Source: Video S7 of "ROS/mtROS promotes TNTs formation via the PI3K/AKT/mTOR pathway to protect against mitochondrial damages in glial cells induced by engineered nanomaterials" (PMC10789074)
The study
The authors expose glial cells in culture (primary mouse cortical astrocytes and the human U251 line) to cobalt nanoparticles, titanium dioxide nanoparticles (TiO2NPs) or multi-walled carbon nanotubes. They study toxicity and tunneling nanotubes, which are thin, actin-containing membrane bridges between cells that do not attach to the substrate.

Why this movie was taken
It is the TiO2NP member of a set of four mitochondrial movies (control and three nanomaterials). It shows primary astrocytes from newborn C57BL/6 mice, in medium without serum. Mitochondria are labelled with MitoTracker, shown in yellow/orange; no other marker is named in the caption. Single panel, taken on a high-content screening system. The text gives one image every 15 min for 24 h after exposure; the first frame's clock reads 00:00 (HH:MM). Scale bar 25 µm. The dose for astrocytes is not clearly stated (30 µg/mL was chosen from tests on U251 cells).

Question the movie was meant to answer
During TiO2NP exposure, where is the mitochondrial label, and does it move within or between astrocytes, and if so how and how fast?

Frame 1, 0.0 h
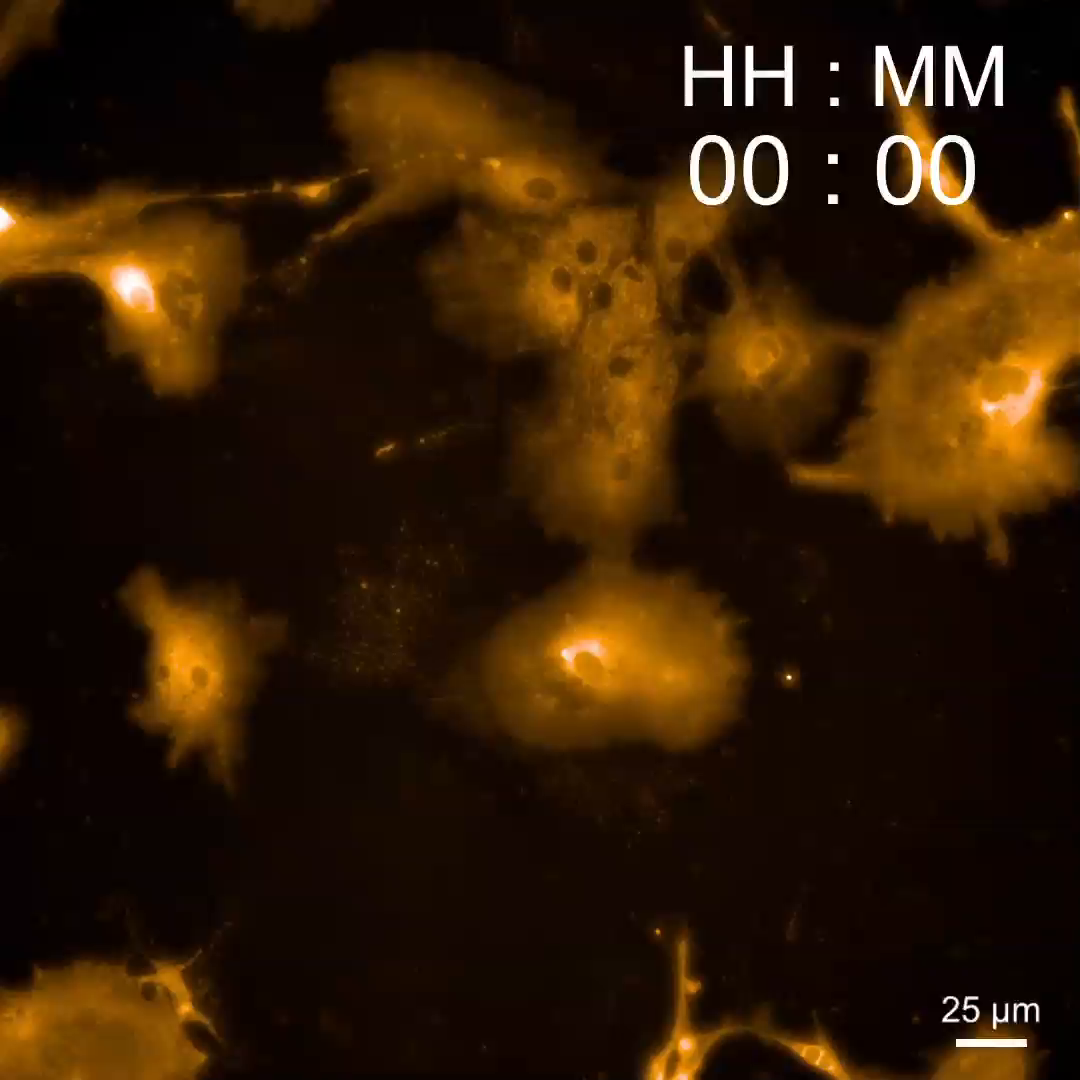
These are primary mouse cortical astrocytes, sparsely plated and spread flat, with gaps that only their processes can cross. Mitochondria normally form a network, densest around the nucleus, and motors carry individual ones along microtubules into the processes. MitoTracker dyes generally load according to mitochondrial membrane potential, so the signal reflects both mitochondrial position and, at least at loading, their energisation. The experiment asks whether, under TiO2NP exposure, labelled mitochondria move within astrocytes or pass between them, possibly through tunneling nanotubes. The dye alone can pass from astrocytes to neurons without mitochondria (PMC13030966), so label is not proof of an organelle.

At the start most cells are well spread, with ragged edges and short protrusions. The label is concentrated beside the nucleus in several, including the large astrocyte at the right and the cell just below the central group, as expected for a perinuclear mitochondrial pool. A hazy signal also fills the cell bodies; out-of-focus light or unbound dye probably contributes, and single mitochondria are not resolved. Dark ovals in the central group are probably nuclei, though some could be vacuoles.

A thin, beaded process spans roughly 75 µm between the left-hand cell and the upper group, which also sends a second, tapering branch the same way. A hazy arm joins the small cell beside the central group to the large right-hand astrocyte, and a short neck joins the group to the cell below. Label already lies along these possible routes, but without an actin marker or proof that they are free of the substrate they cannot be called nanotubes, and one frame shows no transport. The puncta lying between cells could be shed membrane or debris.

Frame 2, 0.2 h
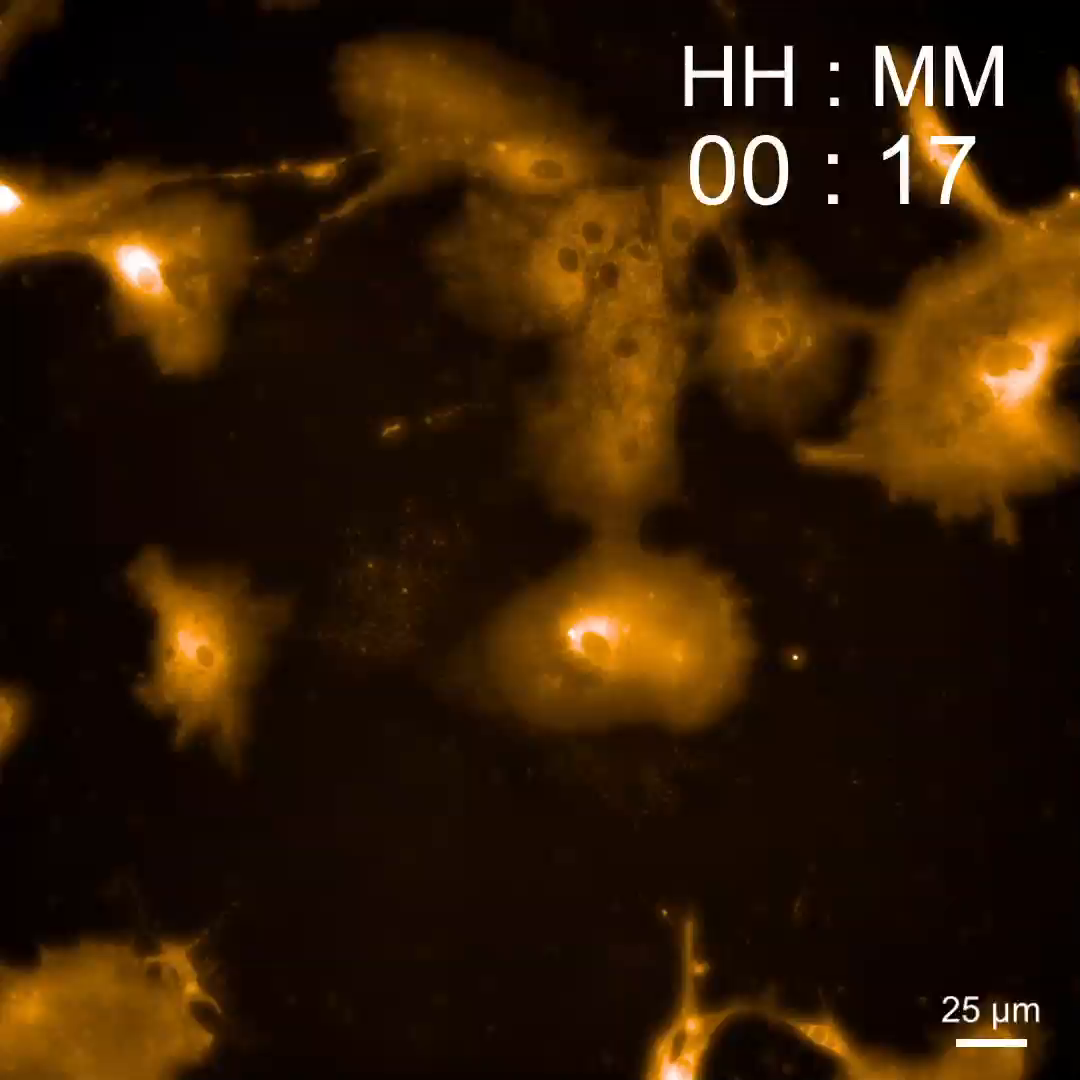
The astrocytes have barely changed in 17 minutes: they keep their outlines, protrusions and contacts. The whole field, including the debris between cells, has shifted together by roughly 7 µm, so this is stage drift rather than migration. TiO2NPs have caused no visible rounding or retraction so far.

The perinuclear mitochondrial pool looks about a tenth brighter in the large right-hand astrocyte and the cell below the central group, and barely brighter in the small, isolated left-hand astrocyte; in the left-hand cell of the upper chain it is already near saturation. Mitochondria could be gathering by the nucleus, or dye could still be loading, but a small focus change would look the same, so I would wait for it to persist.

On the beaded process, the main swellings kept their places relative to the cells at either end, so they are probably stationary mitochondria or varicosities. That does not rule out transport: in cultured cortical axons, moving mitochondria average 0.05–1 µm/s (PMC5084152), and could cross this span between frames.

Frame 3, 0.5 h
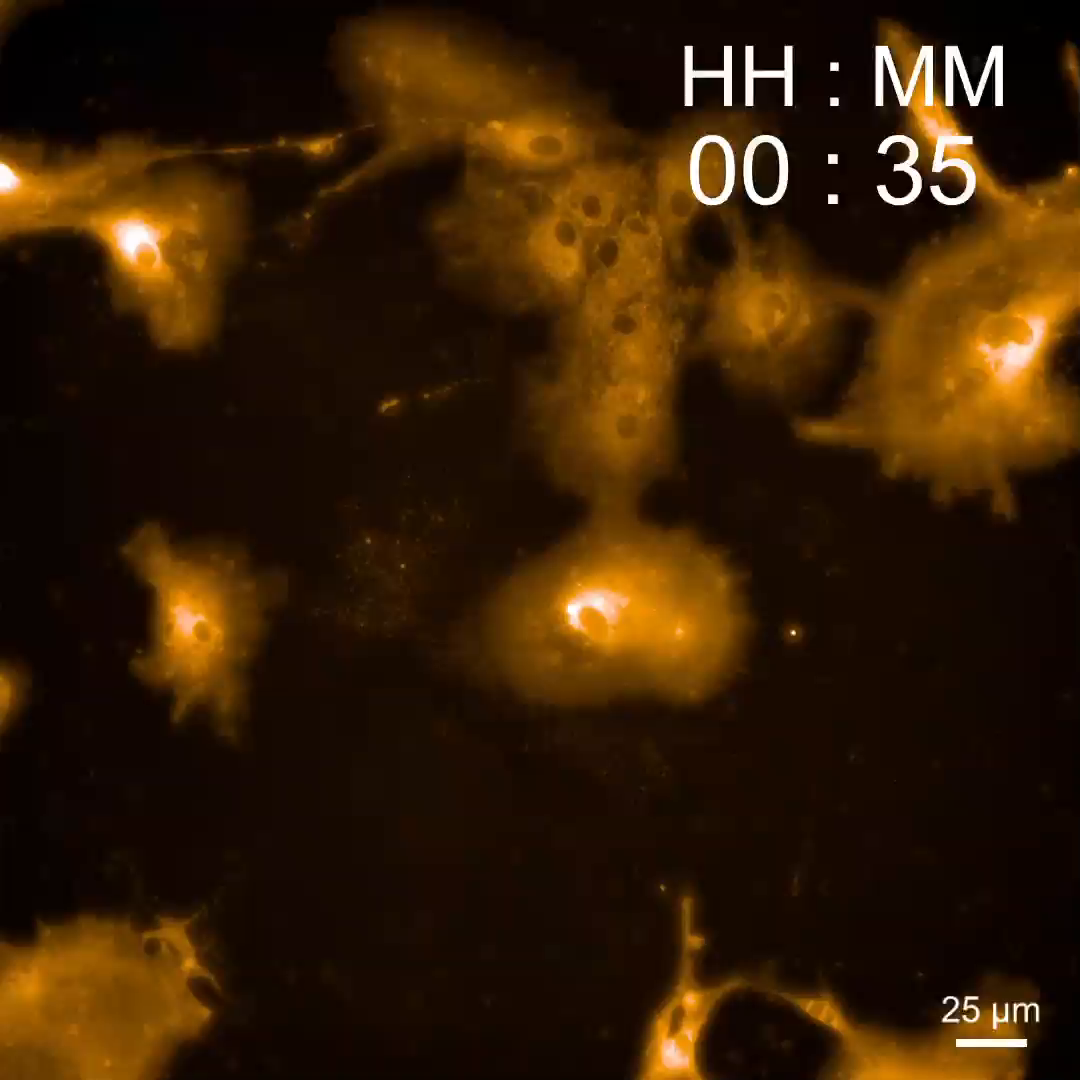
The astrocytes remain in a steady state 35 minutes into the movie. The nuclei, the protrusions of the large right-hand cell and the debris between cells have all moved together by about 8 µm, so this is stage drift again and the cells have not migrated measurably. Spreading and cell contacts also persist, so TiO2NPs have not visibly disturbed adhesion or shape.

The perinuclear mitochondrial pool stays bright beside the same nuclei. In the cell below the central group it looks slightly broader, but dark ovals elsewhere also look crisper, so a small focus change could explain this. There is no clear sign of the membrane-potential loss that would be expected to dim a potential-sensitive dye, although some MitoTrackers stay bound after depolarisation.

The main swelling on the beaded process has again kept its place, which strengthens the case for a stationary mitochondrial cluster or varicosity. No label has visibly passed between cells, though faster traffic could be missed between frames.

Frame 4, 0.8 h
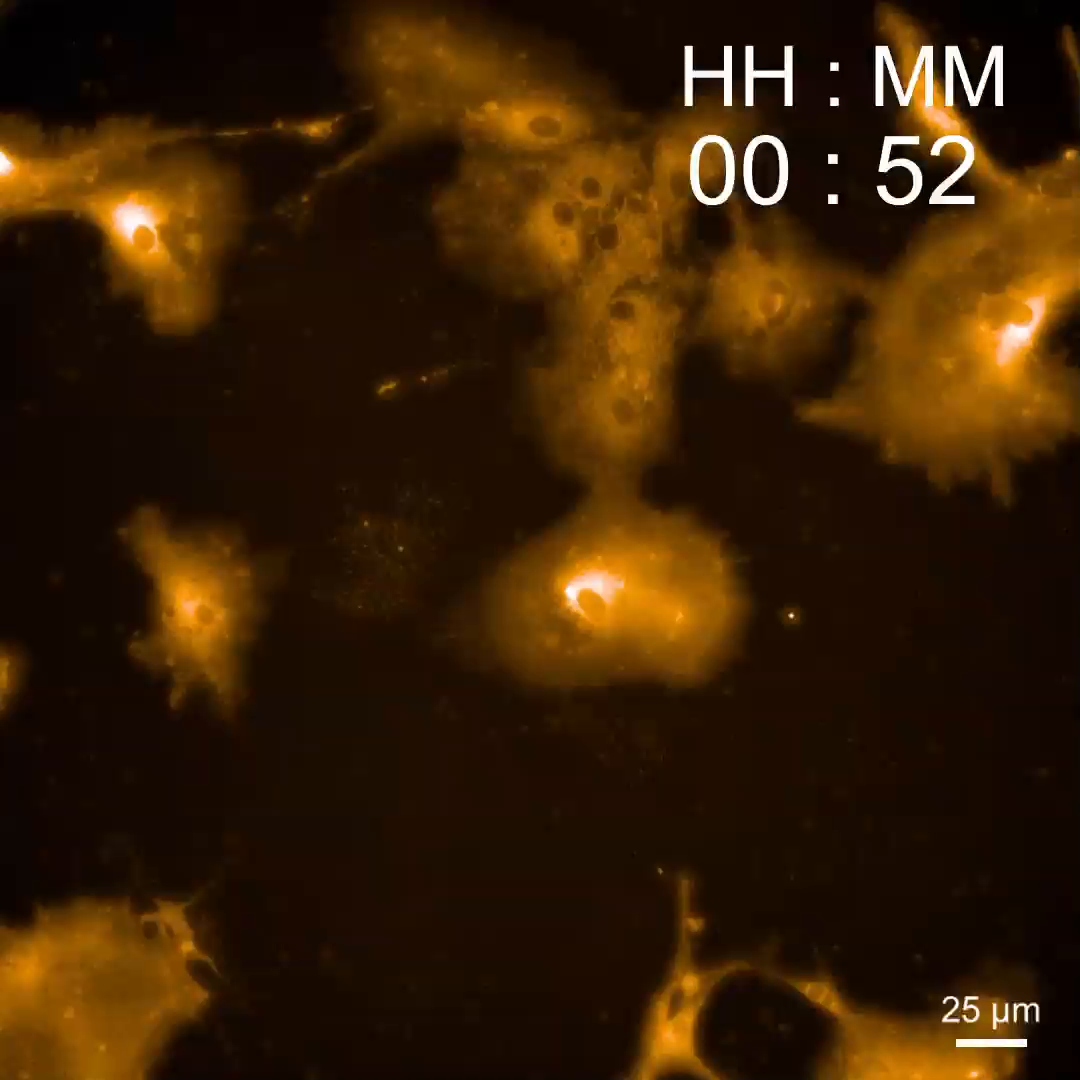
The large right-hand astrocyte has rearranged its perinuclear mitochondrial pool while the cell itself stayed put. At 35 minutes the label curved beneath the nucleus with arms on both sides; now it is a more compact band along one flank, pointing away from the nucleus. Motors hauling mitochondria along microtubules could probably do this in 17 minutes, but nuclear rotation or a focus change could also contribute.

The pool has dimmed in the cell at the base of the lower protrusion, has begun to dim in the left-hand cell of the upper chain and is only slightly down in the small left-hand astrocyte, yet stays as bright as before in the large right-hand cell and in the cell below the central group. Uneven dimming could reflect mitochondrial dispersal, lost potential or local focus, so it is not yet evidence of TiO2NP toxicity.

The beaded process still holds its main swelling, and the neck between the central group and the cell below persists. No transfer between cells is visible.

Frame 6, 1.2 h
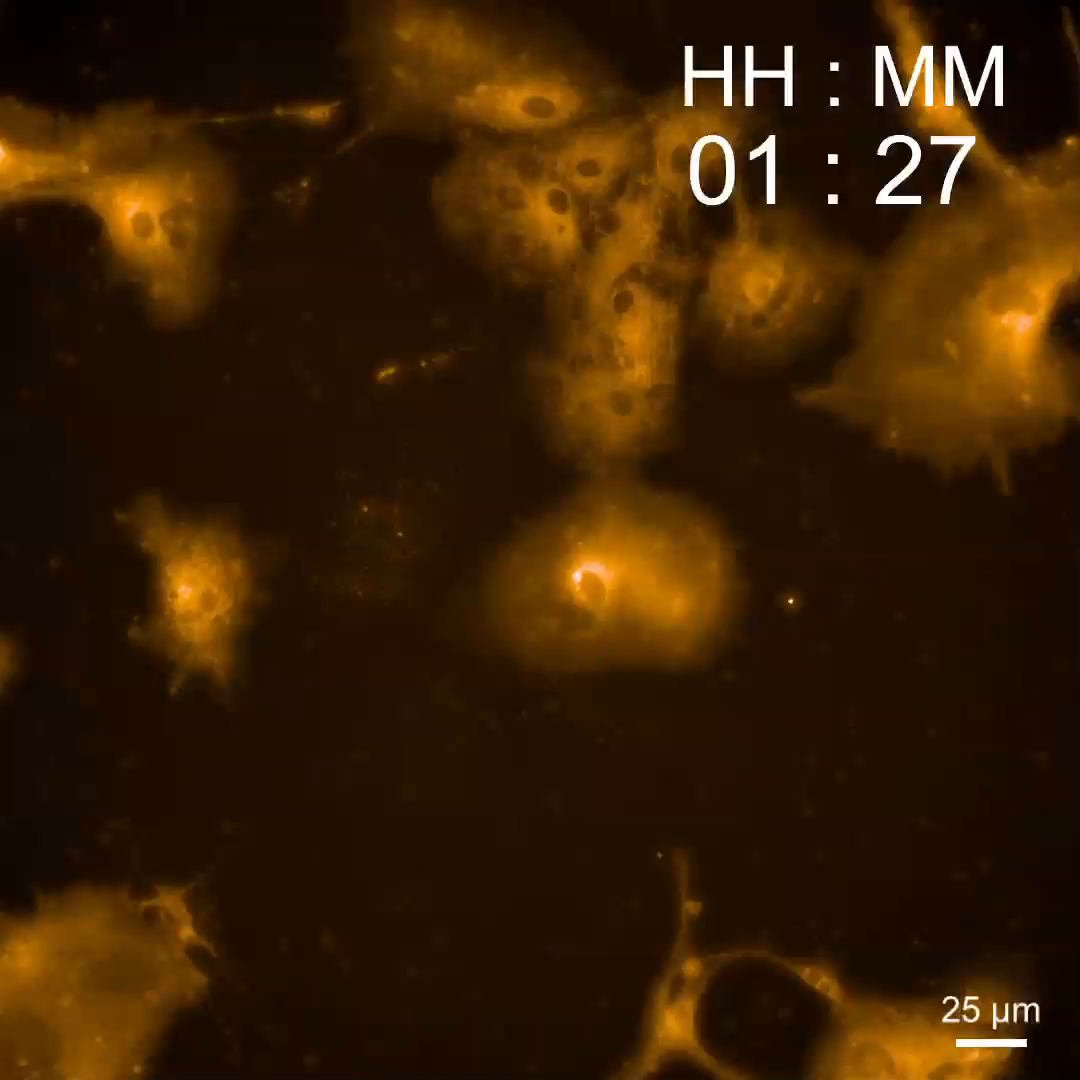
The astrocytes with the brightest perinuclear mitochondrial pools have lost much of that signal. In the left-hand cell of the upper chain the pool has faded almost to the level of the cell body, most steeply before 01:09; in the large right-hand cell it is down to a small patch, and in the cell below the central group to a crescent on one side of the nucleus, and these two lost most of theirs in the last 17 minutes. Depolarisation, mitochondrial dispersal, bleaching or dye loss could each explain it, and focus may contribute, since nuclei in the central group look crisper. The study's untreated field also loses its bright pools over roughly its first three hours, so this fading need not be a TiO2NP effect.

The cells remain spread, with no rounding. The neck below the central group is fainter, but dimming alone could hide a surviving bridge. Dark ovals beside the nucleus in the left-hand cell and in the small cell next to the group could be vacuoles.

The beaded process keeps its main swelling, though its link to the upper group is now indistinct. The upper group's second branch is withdrawing from the cluster of puncta at its tip, which stays behind. No transfer is visible.

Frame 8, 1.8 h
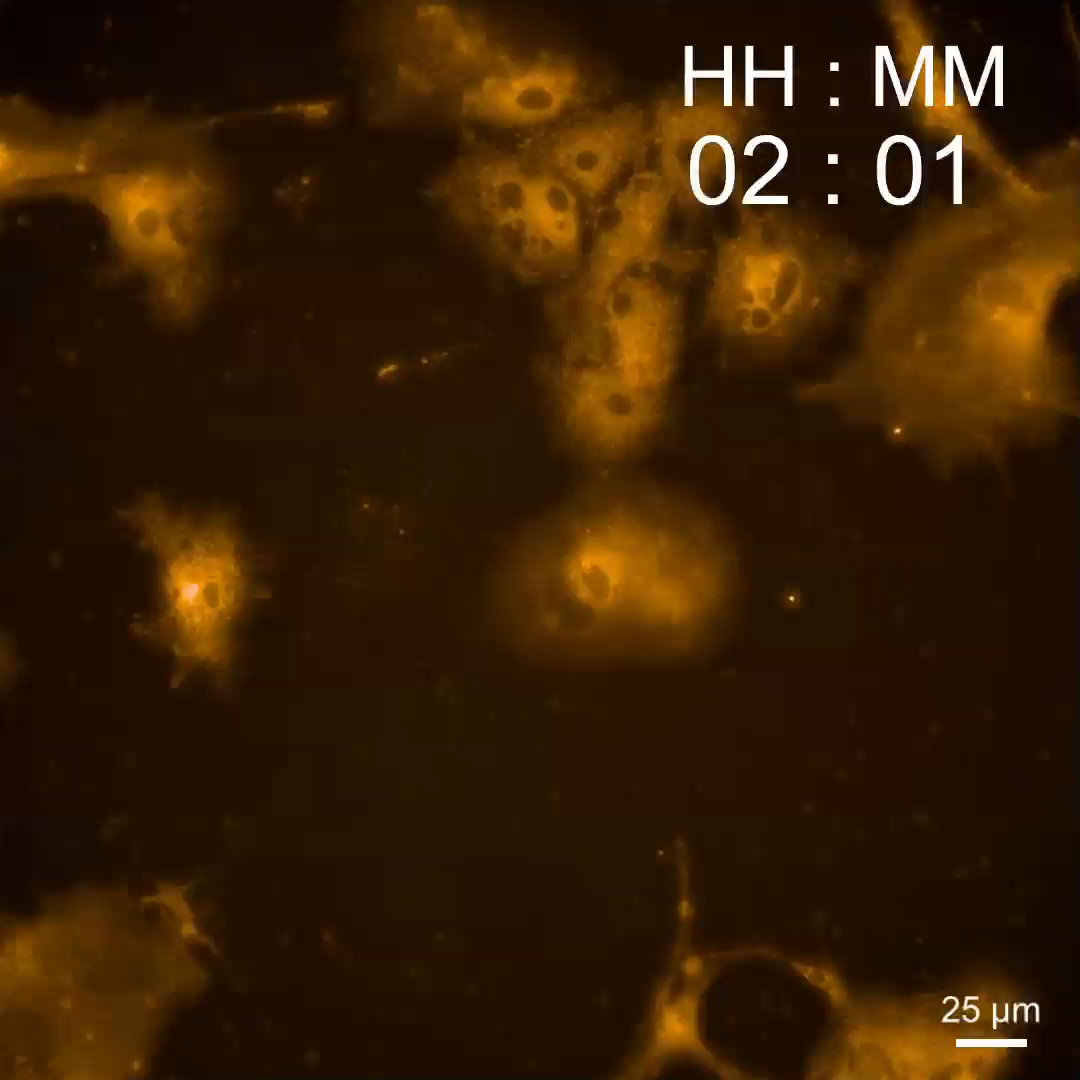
Several astrocytes now show clear-lumened compartments, strengthening the earlier suggestion of vacuoles. The small cell beside the central group has developed a large, elongated dark oval and rounder ones, with labelled cytoplasm squeezed into rims between them. The group's upper-left cell now holds several dark ovals, more than nuclei alone would readily explain, and a dark patch near the nucleus of the cell below has become distinct. Swollen endosomes or macropinosomes, perhaps after particle uptake, are plausible, but serum-free stress or focus could contribute.

Perinuclear label fades stepwise in the cell below the group and the large right-hand astrocyte, while a spot beside the nucleus brightens in the small left-hand astrocyte. Uniform bleaching cannot explain these opposite trends; mitochondrial redistribution, altered dye retention or local focus could.

Contacts are loosening. The upper group's second branch has withdrawn, leaving its cluster of puncta stranded on the substrate, a likely source of some extracellular label. The arm between the small cell and the large right-hand astrocyte is now barely visible. The beaded process keeps its terminal swelling, but the faint strand on the upper group's side is no longer visible, through retraction or dimming. No transfer between cells is visible.

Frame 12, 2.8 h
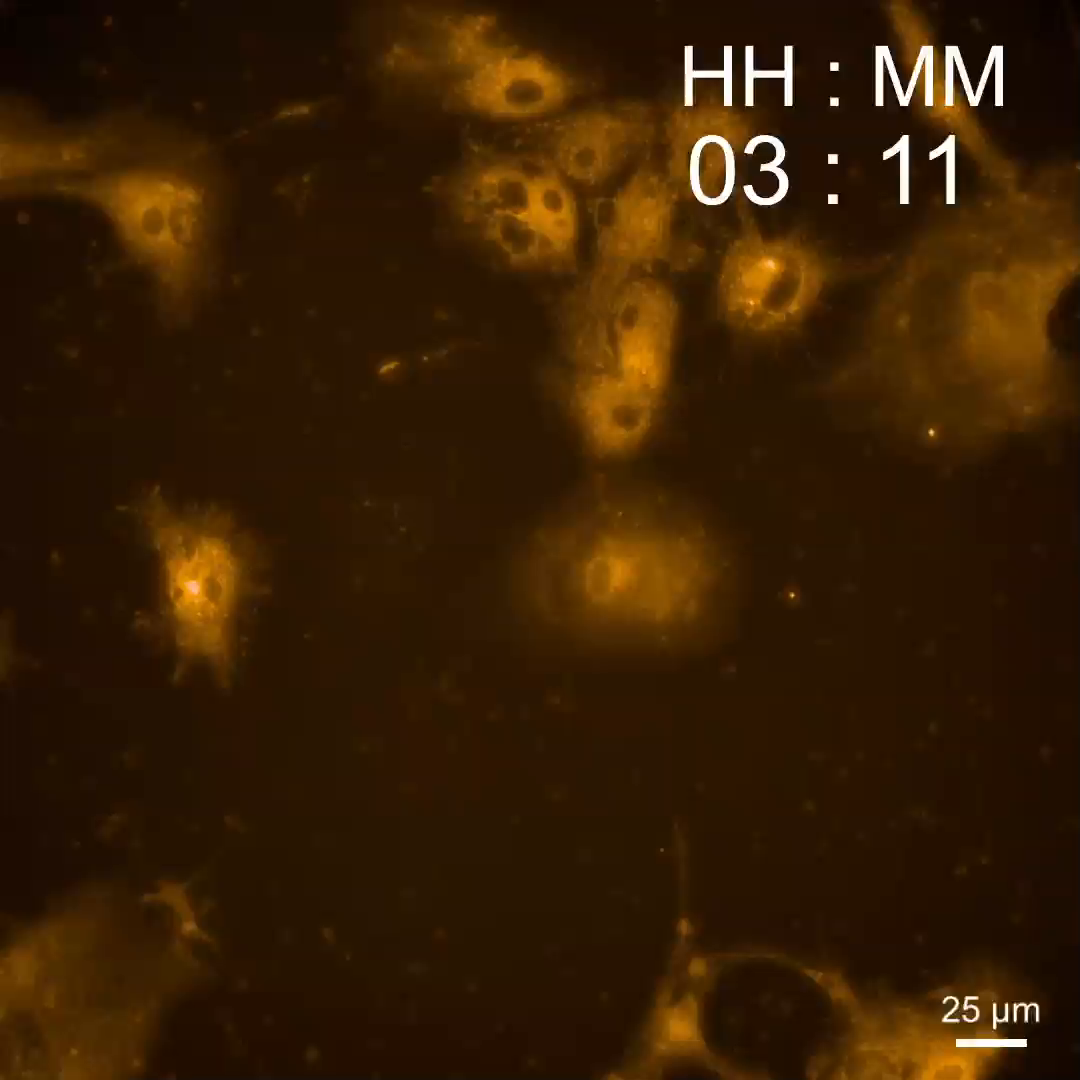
The small astrocyte beside the central group is contracting while its vacuoles remodel. Its diffuse skirt has drawn in to a compact, brighter body. The round compartment below has shrunk or broken up while the large oval persists, and label has concentrated beside that oval. Thickening as the cell contracts could brighten the label without more energised mitochondria. In the group's upper-left cell, the lower dark compartments now form a larger irregular one, which suggests vacuole fusion, though the membranes are unmarked.

In contrast, the large right-hand astrocyte and the cell below the group keep fading, with indistinct margins, so retraction, dye loss and focus are hard to separate. A bright spot at the large cell's edge moved about 12 µm, partly inward, relative to nearby debris, mostly in the first 35 minutes, then stalled. At roughly 0.3 µm/min, it was probably carried by actin flow or edge retraction; its identity is unknown.

The beaded process is dimmer and its terminal swelling has moved a few micrometres back toward its cell, favouring retraction. No transfer between cells is visible.

